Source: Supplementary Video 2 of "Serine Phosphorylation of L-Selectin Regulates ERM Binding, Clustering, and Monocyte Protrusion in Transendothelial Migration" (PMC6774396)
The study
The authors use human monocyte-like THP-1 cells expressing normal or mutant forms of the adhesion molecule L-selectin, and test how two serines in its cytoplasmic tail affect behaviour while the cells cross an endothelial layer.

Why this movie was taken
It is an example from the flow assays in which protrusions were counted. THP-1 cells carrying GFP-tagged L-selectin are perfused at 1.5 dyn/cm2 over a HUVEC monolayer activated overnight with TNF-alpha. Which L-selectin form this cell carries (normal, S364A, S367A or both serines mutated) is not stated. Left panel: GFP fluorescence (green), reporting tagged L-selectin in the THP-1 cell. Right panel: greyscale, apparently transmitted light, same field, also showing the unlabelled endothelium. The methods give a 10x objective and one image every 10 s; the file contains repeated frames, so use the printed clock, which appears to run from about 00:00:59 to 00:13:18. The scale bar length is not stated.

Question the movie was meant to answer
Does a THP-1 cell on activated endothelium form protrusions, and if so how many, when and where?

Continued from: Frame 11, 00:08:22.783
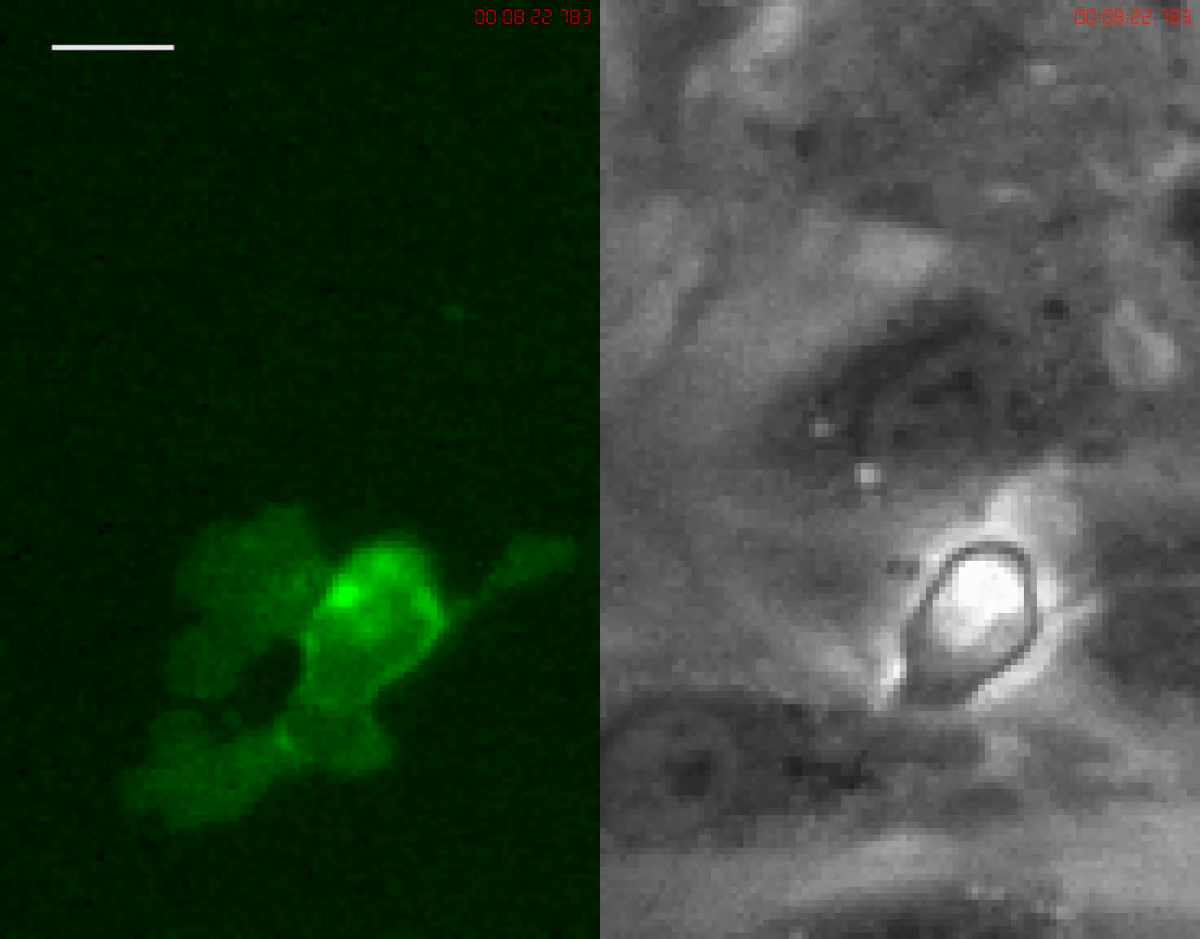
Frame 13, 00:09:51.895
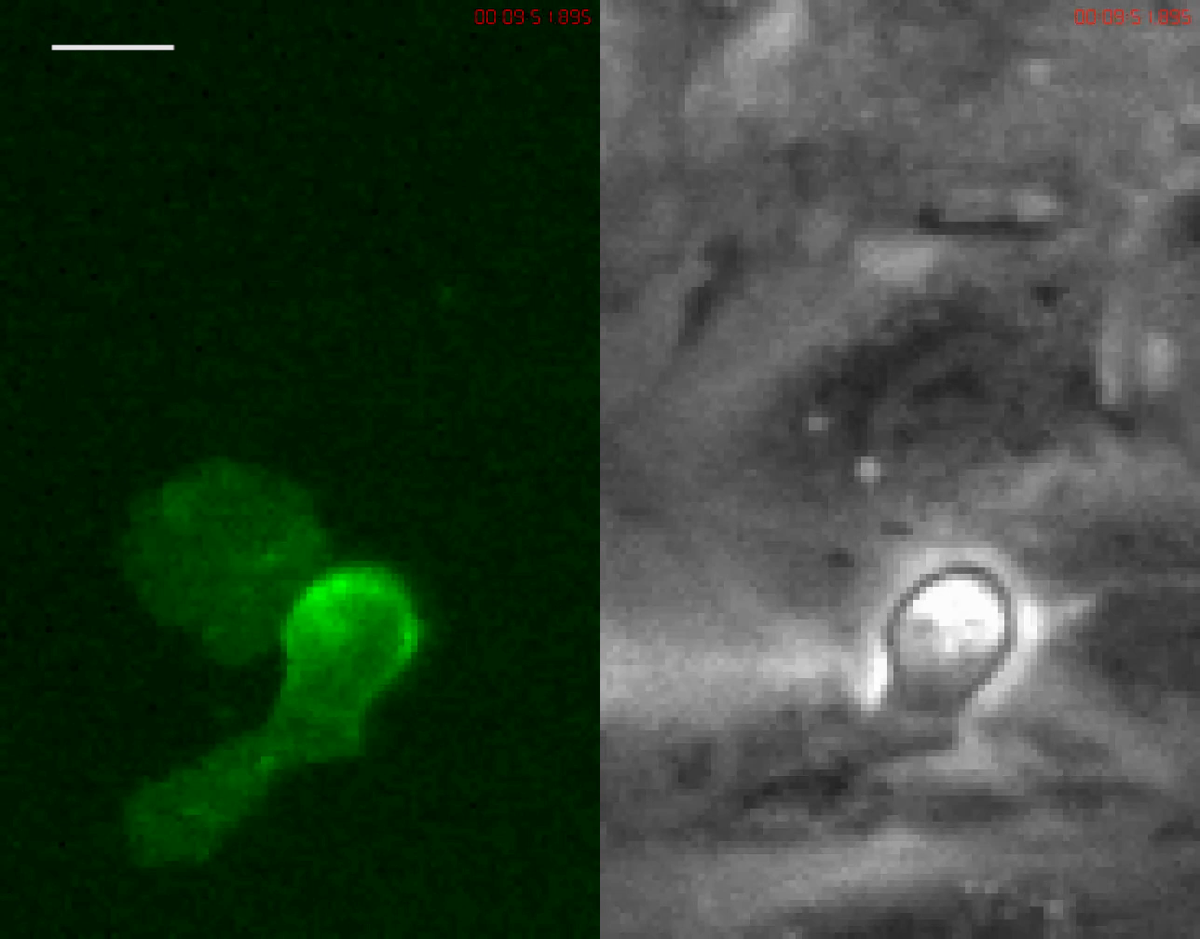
The THP-1 cell is narrowing its exploration to two protrusions, though neither has yet taken over. It withdrew the opposite stalk first: the stalk shortened by about half a scale bar within about 30 s and is now gone, so its tip released rather than staying anchored. Meanwhile the flank lobe kept growing into a broad, rounded sheet, probably through branched actin at its rim. The longer arm first lengthened by about a quarter of a scale bar and forked, then drew back to a blunter, smoother tip, so it has already stalled. The ground between the two has opened up.

The body's blunt pole has drawn in a little and the whole body has shifted slightly toward the sheet. Slow feeding through a gap remains possible, but the large refractile body shows that most of its thickness has not passed, and rounding by cortical contraction could look similar.

L-selectin-GFP now caps the blunt pole and the flank from which the stalk withdrew, perhaps with recovered membrane, and the bright spot at the arm's base has faded. The lobes stay dim, largely because they are thin, so shedding is not shown.

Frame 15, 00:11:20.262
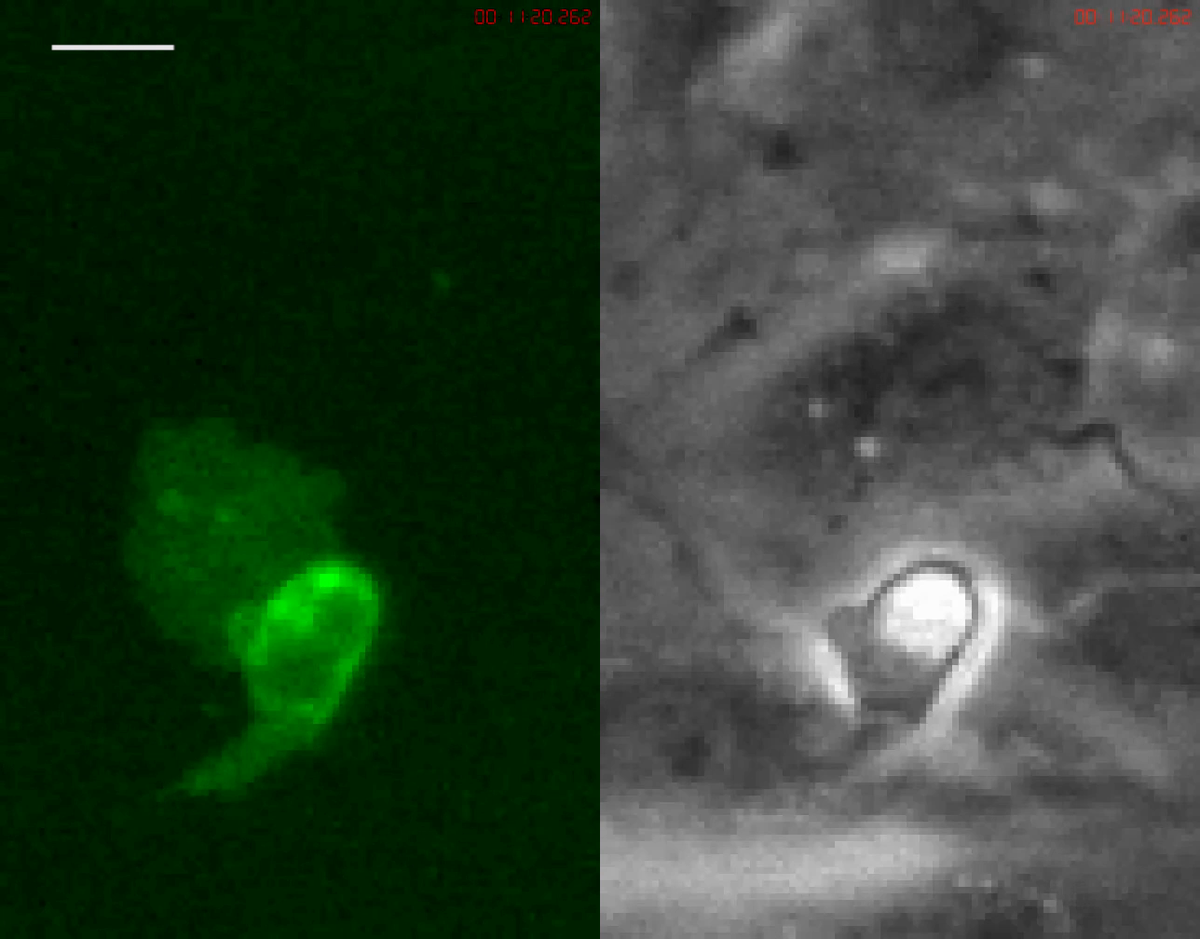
The THP-1 cell is settling the contest between its two protrusions in favour of the broad flank sheet. The longer arm narrowed first, then withdrew to a short, tapering tail, as expected if its actin growth stopped while contraction drew it in. Over the same period the sheet extended toward the central endothelial nucleus and its edge became scalloped, so its front is still actively exploring.

The body is beginning to follow: it has shifted about a third of a scale bar toward the sheet, and a grey, angular bulge has appeared on that side while the refractile part has shrunk. The bulge carries L-selectin-GFP and could be inflowing cytoplasm or a bleb. The cell is far from fully across. L-selectin-GFP outlines the body around a dimmer centre and remains strongest near the blunt pole, with no enrichment in the sheet.

The straight bright band beside the body vanished within about 30 s while the endothelium under it was unchanged, and a parallel band now crosses another part of the field. Both are probably other cells blurred as the flow carried them past during the exposure, so they say nothing about the HUVECs or this cell, except that perfusion continues.

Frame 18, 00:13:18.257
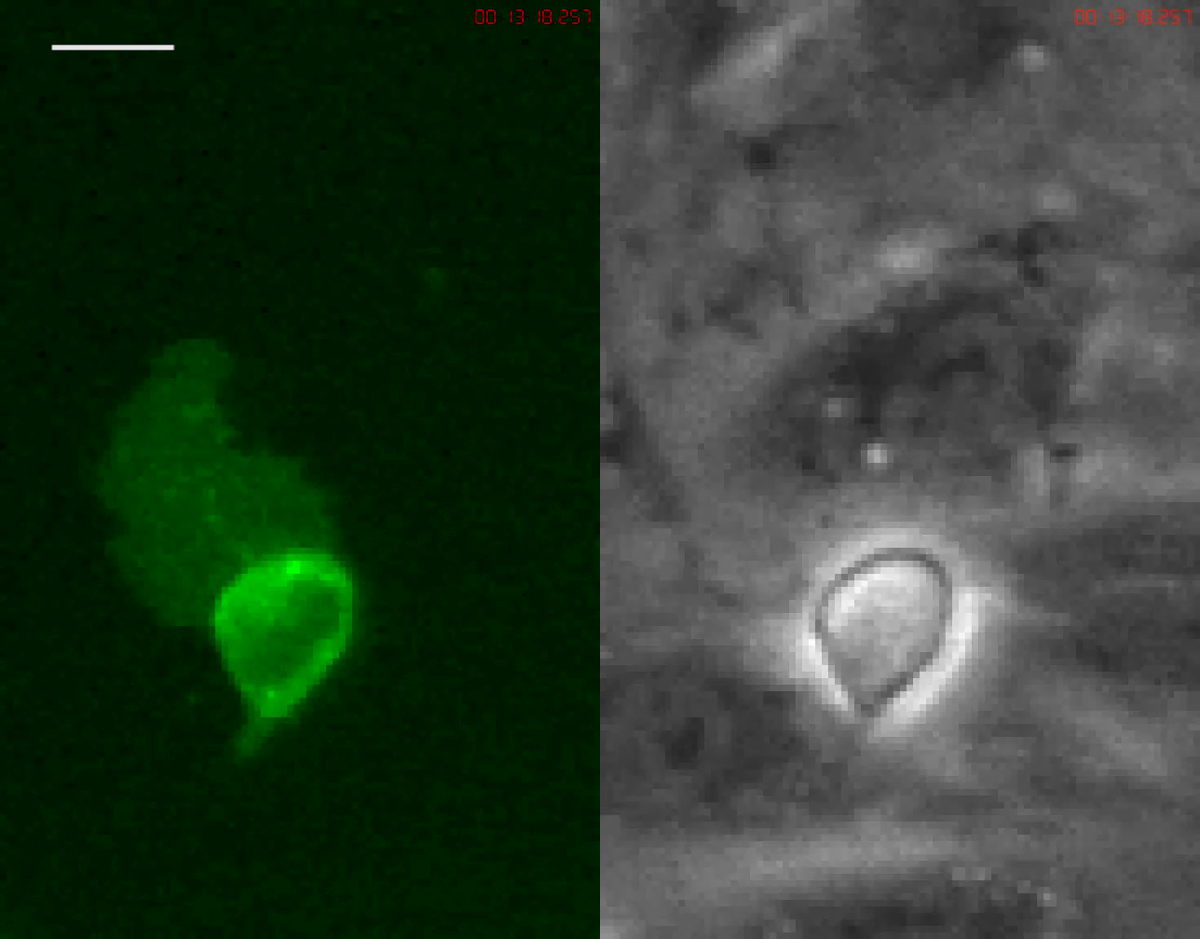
The THP-1 cell has re-established one dominant front, but the recording ends before it visibly completes diapedesis. The losing arm withdrew to a short stub within about a minute and a half and then stayed there, probably as a rear tail. The flank sheet meanwhile lengthened alongside the central endothelial nucleus, and in the last 30 s its leading part narrowed into a tongue, so actin growth probably became concentrated at one part of its edge.

The body and its tapered end both slid toward the sheet by about a fifth of a scale bar, so the tapered end was not a fixed anchor or gap. The grey bulge was absorbed into the outlined body, so it was a passing change in body shape. The refractile interior dimmed and became more even, perhaps from flattening, but the outline has not shrunk and the halo persists.

L-selectin-GFP outlines the body and stays dim in the thin sheet, without clear enrichment at the front. The cell thus made several protrusions in succession, but their depth remains unproven.

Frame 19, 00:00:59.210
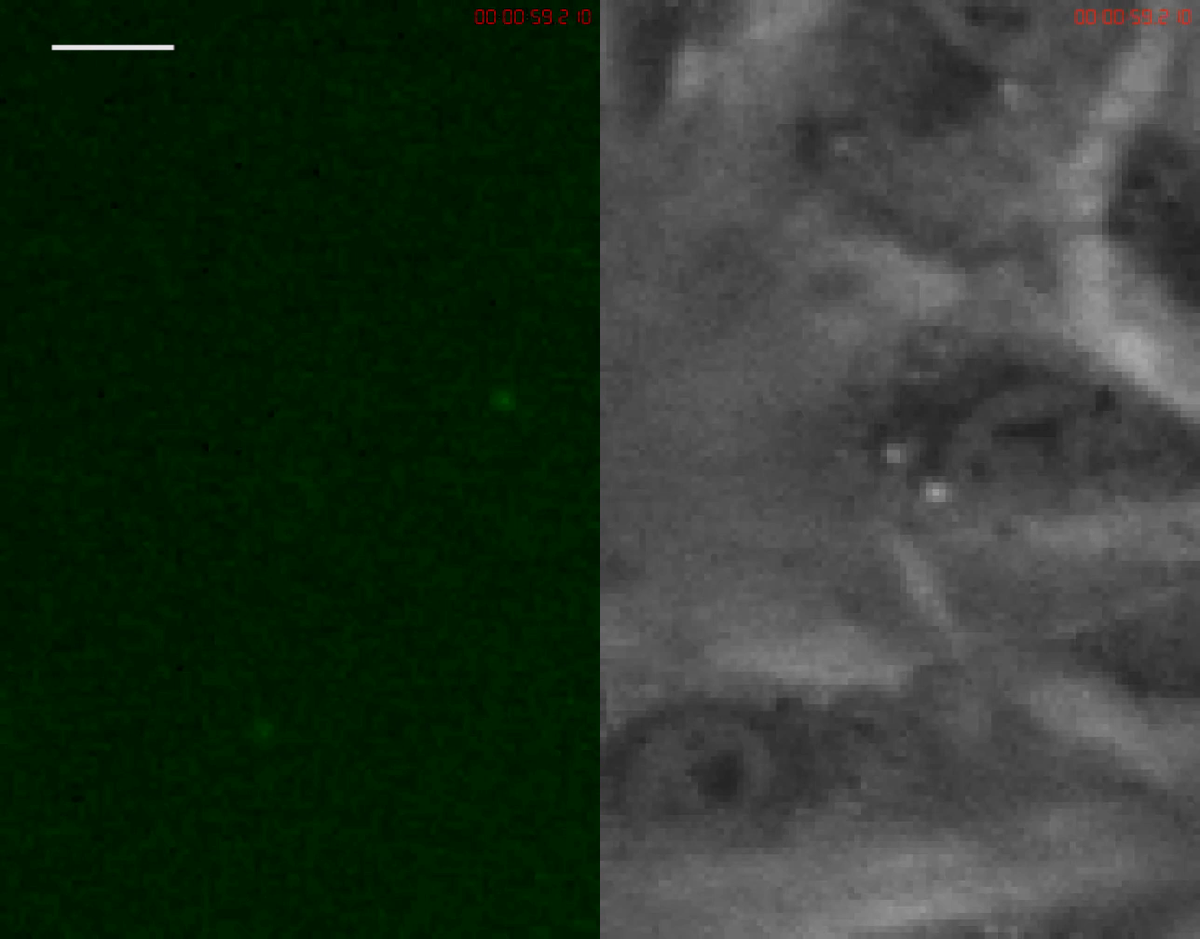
The THP-1 cell has not detached or crossed: the clock has returned to 00:00:59, so the file is showing the opening frame again, before capture. The absence of the cell and of its L-selectin-GFP therefore says nothing about its fate after 13:18.

The repeat does allow a before-and-after comparison of the endothelium. Over about 12 minutes, the two granules and the central nucleus moved together by roughly half a scale bar and the neighbouring nucleus by rather less, while a pale streak on the far side of the cell's path did not move. One of the faint GFP specks moved by more than a whole scale bar, yet stayed in view throughout, so it is probably attached to, or inside, a moving HUVEC. Stage drift alone would move everything equally, so these HUVECs were probably shifting relative to one another. The broad bright border beyond the central nucleus also lost its definition, as expected if cell edges flattened or rearranged. TNF-alpha is known to loosen junctions and make endothelial cells more motile, though junctions are unlabelled here.

My earlier arguments from a "fixed" endothelial site therefore need caution, because the substrate was itself moving.

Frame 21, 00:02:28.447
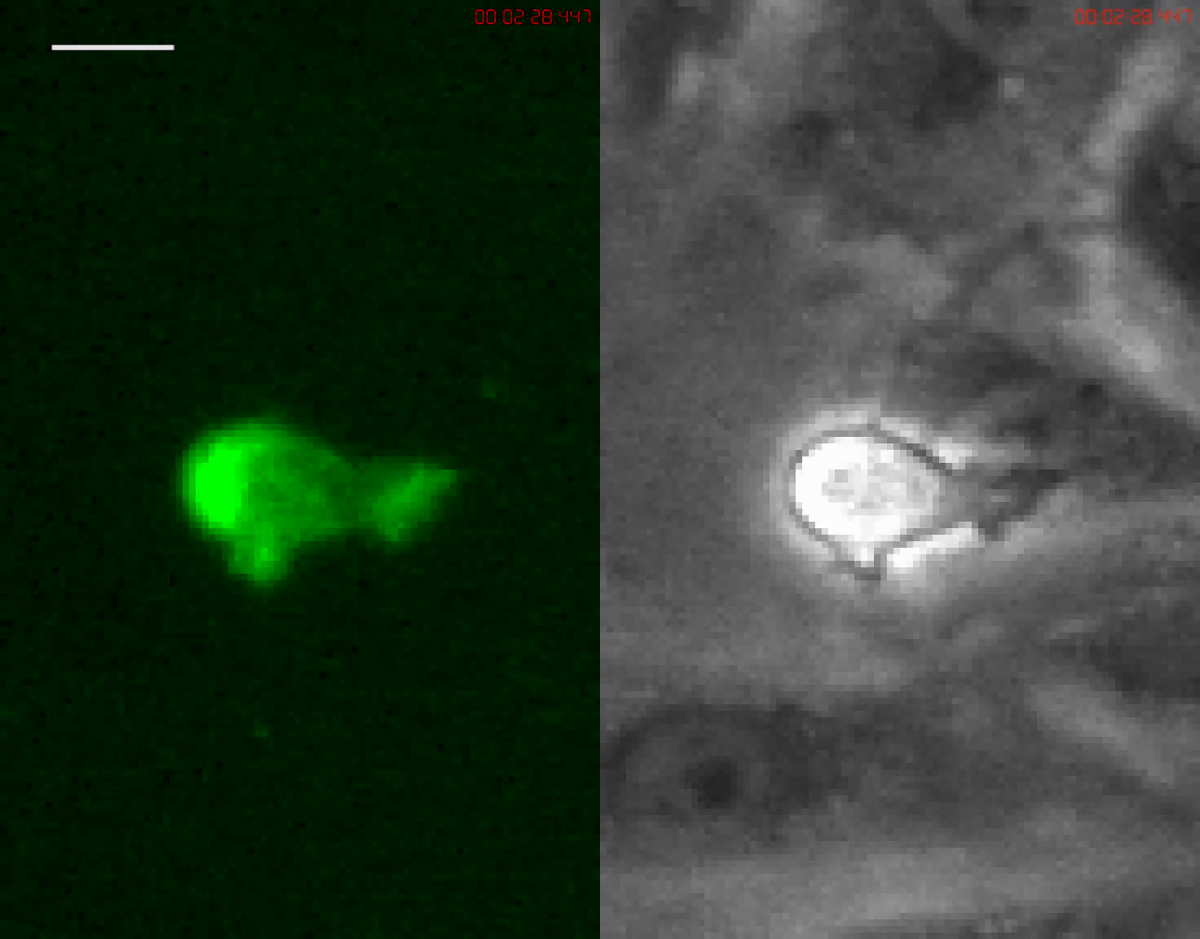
This is the same THP-1 cell at the same moment as before: the clock has replayed 00:02:28, so it is not a second capture and adds nothing to the protrusion count. The endothelium was still empty at about 00:01:29, so arrest, polarisation and both protrusions fit within roughly a minute.

The cell body covers the site of the two endothelial granules, and its main L-selectin-GFP protrusion overlaps the edge of the central nuclear region. That is the thick part of a HUVEC, not an obvious border, so a junctional route is unproven. Phase-dark streaks flanking the protrusion carry no matching GFP and are probably endothelial.

A dark, branching line between neighbouring HUVECs was already sharpening before the cell appeared, and it is clearer now. It is GFP-free, so it probably reflects endothelial edges remodelling, although a slight focus change could contribute.

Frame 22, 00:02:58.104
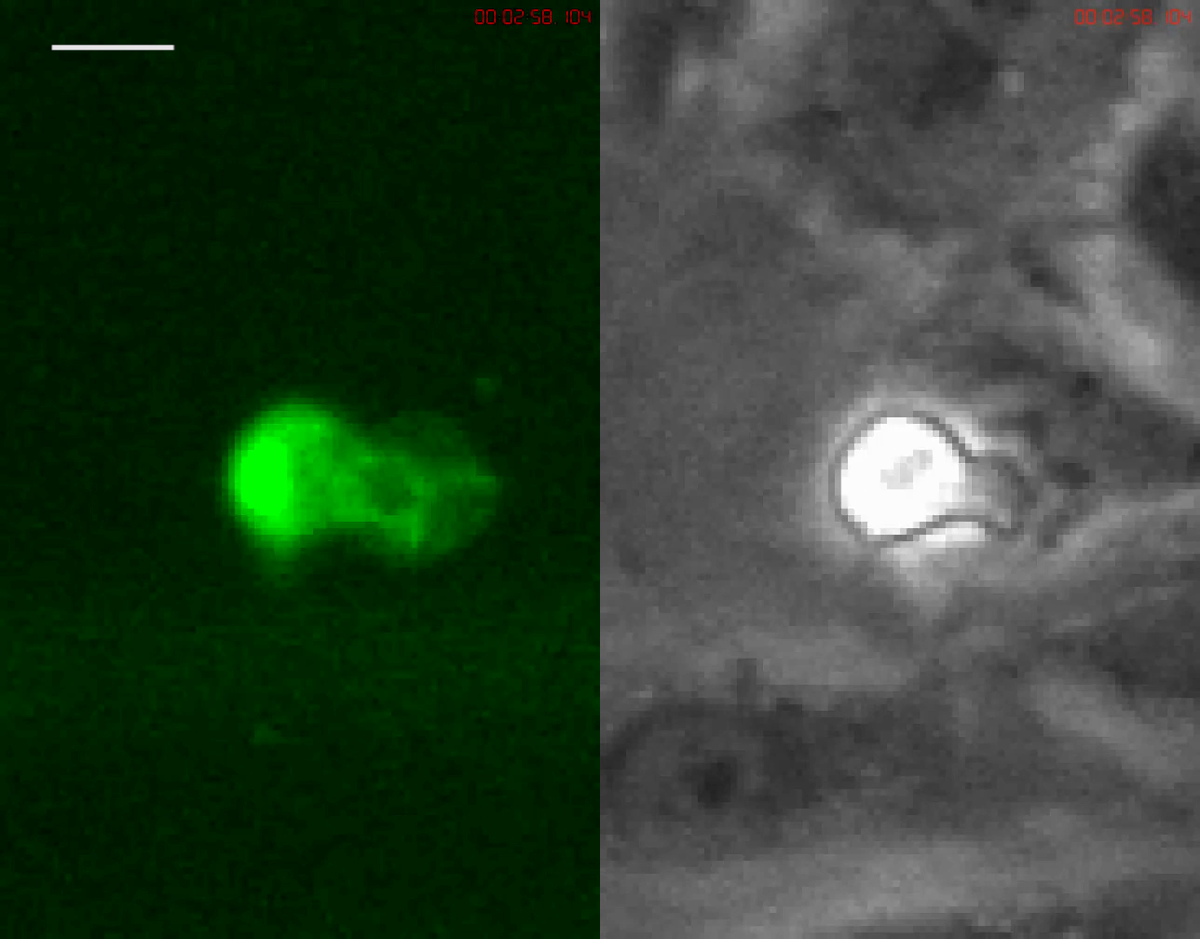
This is a replay of the first advance, not a new one, so the protrusion count is unchanged. The THP-1 cell's rear and front both moved about a third of a scale bar in 30 s, while the waist barely shifted. The cell is therefore translocating through its waist, probably by myosin contraction behind and actin growth ahead. The fan also widened sideways, as expected for a sheet spreading beyond a constriction, but the waist thickened too, so any gap must have stretched. A cell crawling on the surface remains possible.

The dim centre in the L-selectin-GFP coincides with the grey lobe beyond the waist. It could be part of the nucleus entering early, since a membrane-tagged protein would be sparse there, but no nuclear marker tests this.

The flank protrusion dims more than it shortens and shifts slightly forward with the body, so whatever it contained has mostly been drawn in while its outline persists.

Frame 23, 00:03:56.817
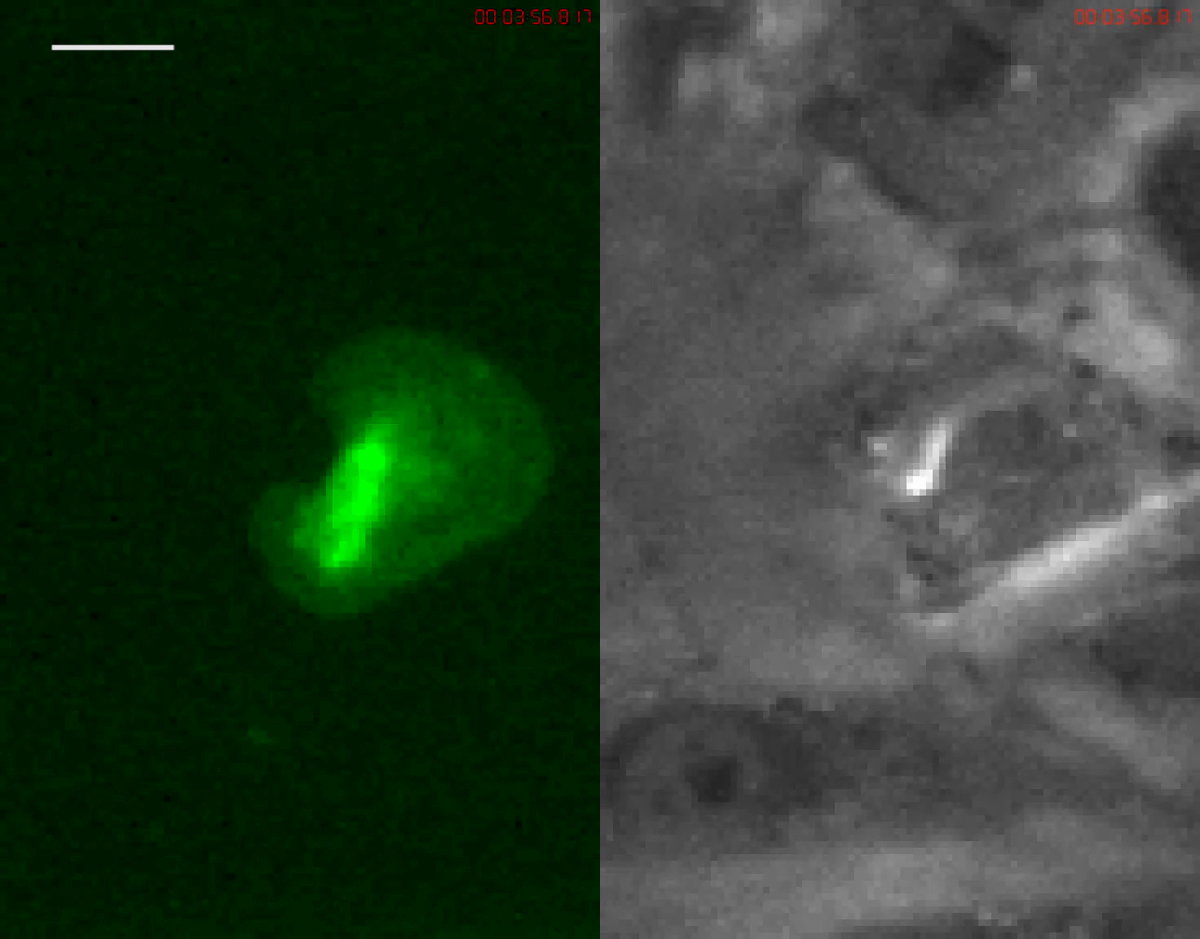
This is a replay of the cell's rapid spreading, with no new protrusion to count. In about a minute the THP-1 cell converts its round body into a thin sheet, and its old rear site is largely vacated. The sheet's front gains roughly half a scale bar, but one side gains more, so actin-driven growth is broadening as well as advancing.

The L-selectin-GFP bar lies across the former waist, about twice as long as that waist was wide. It sits slightly ahead of the bright rear-edge strip and extends past it, so the two are different features. Folded or clustered membrane along a slit is possible, but the slit would have had to widen considerably. The endothelial ridge brightens along the sheet's straight edge, perhaps because the sheet lifts or pushes it.

The rear lobe overlaps the earlier flank protrusion's site, so it may be that protrusion persisting rather than membrane fanning out around an entry point. The cell's later return to a thick, haloed body leaves three readings: reversible partial diapedesis, a brief stay below followed by reverse transmigration, or flattening on top.

